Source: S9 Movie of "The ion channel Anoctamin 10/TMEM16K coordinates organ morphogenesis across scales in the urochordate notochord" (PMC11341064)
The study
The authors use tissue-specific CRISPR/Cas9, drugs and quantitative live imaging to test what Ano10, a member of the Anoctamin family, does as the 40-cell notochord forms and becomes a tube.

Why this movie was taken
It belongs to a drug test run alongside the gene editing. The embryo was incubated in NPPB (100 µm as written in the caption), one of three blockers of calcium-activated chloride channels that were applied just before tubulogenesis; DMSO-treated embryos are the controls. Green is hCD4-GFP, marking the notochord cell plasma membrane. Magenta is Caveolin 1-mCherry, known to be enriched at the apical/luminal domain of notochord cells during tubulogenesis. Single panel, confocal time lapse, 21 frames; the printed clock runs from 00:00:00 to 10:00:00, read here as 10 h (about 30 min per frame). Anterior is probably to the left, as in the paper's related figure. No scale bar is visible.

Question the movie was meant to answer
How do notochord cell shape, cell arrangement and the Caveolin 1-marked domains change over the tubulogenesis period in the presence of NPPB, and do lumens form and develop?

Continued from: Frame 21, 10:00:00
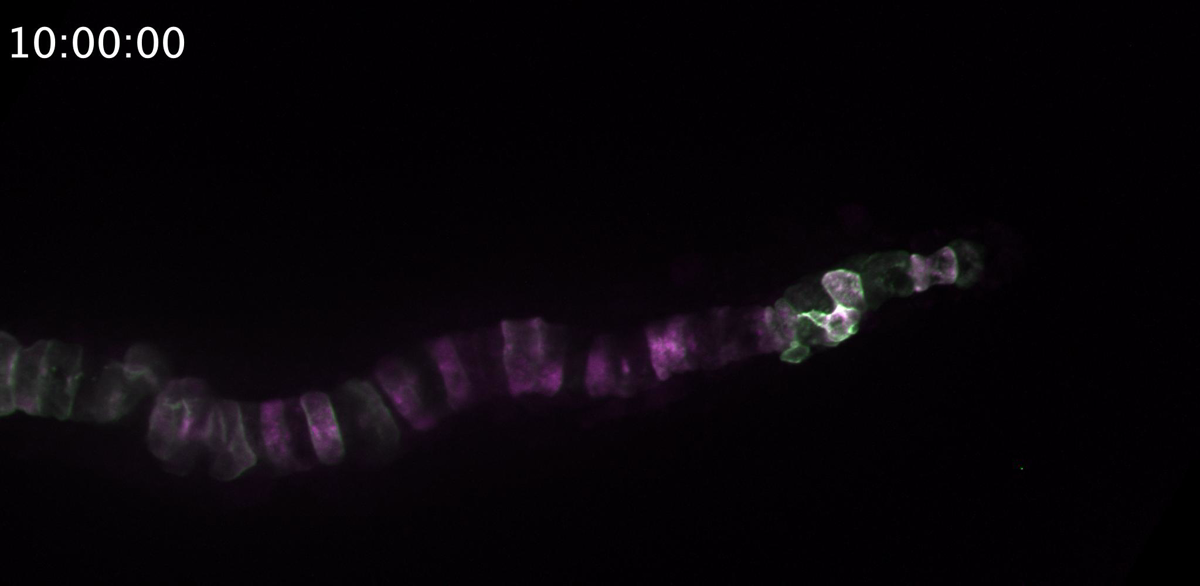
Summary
The Ciona notochord stiffens the larval tail. Normally its 40 post-mitotic cells line up in single file, elongate, and open fluid-filled lumens between neighbours that later join into a tube. Ion and water transport probably drives lumen growth, and NPPB should disturb chloride exit. Here the cells began as mostly stacked drums, with misalignment already present anteriorly and posteriorly (00:00). Within 30 minutes the rod shortened by about one-sixth, most strongly in the posterior half of the mid-notochord, where drums became thinner along the axis and taller. It settled by 01:30, regained about 5% by 04:00, then largely stalled while bowing more, ending about 14% shorter than it began. Individual cells kept reshaping, most strongly in the posterior misaligned group, which never formed a single file and carried a lasting bud from 07:00. Caveolin 1 moved between cell interiors and edges, and from about 06:30 concentrated at a few contacts. No recognisable lumen opened by 10:00.

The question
The movie answers partly. Shape and arrangement are fairly clear: drums are compressed by 01:30 and most stay tall and thin at 04:00, while the posterior cells remain side by side from 00:00 to 10:00. Caveolin 1 remains mostly across cell bodies or broad faces. A few contacts hold longer-lived foci: one posterior face in the mid-notochord recurrently from 04:00 to about 09:00, the drum ahead of it from 08:00 to 10:00, and the anterior overlapping group from about 06:30. No lens-shaped lumen or continuous tube is visible. In the study's DMSO movie, domed lumens are visible by 02:30 and a continuous tube by the end, and small lumens edged by Caveolin 1 appear in the T16A inhibitor and NS3728 movies, so the same markers can reveal lumens. Mosaic labelling and limited resolution could still hide tiny pockets, and starting stages may differ. One embryo, already irregular, cannot show that NPPB caused the failure or that Ano10 was its target.

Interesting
1. The rod shortens and widens early and barely recovers (00:00 versus 01:30 and 10:00), while faint bodies beside it keep their spacing. That argues against whole-tail contraction. Loss of the actomyosin ring that normally lengthens these cells at constant volume (PMC3913557), weakened sheath constraint or altered cell volume could explain it. I am confident of the change, not the cause. Image actomyosin, measure cell volumes in 3D and wash out NPPB.
2. Caveolin 1 gathers along internal contacts in the anterior overlapping group from about 06:30, and at mid-height on a mid-notochord drum's posterior face from 08:00, and both last to 10:00. Polarity may begin without lumen opening. My confidence is low to moderate, because overlapping membranes or aggregates could look alike. Image with finer depth sampling alongside a Par-complex marker and an extracellular dextran.
3. A membrane-bounded bud on the posterior group's flank persists from 07:00 to 10:00. It may be a protrusion, an extruded fragment or early cell damage. Normal notochord blebs retract within minutes (PMC3913557), so persistence is unusual, but identity is unknown. Use faster imaging with actin and cell-death markers, and check for it in repeat DMSO and other-blocker embryos.

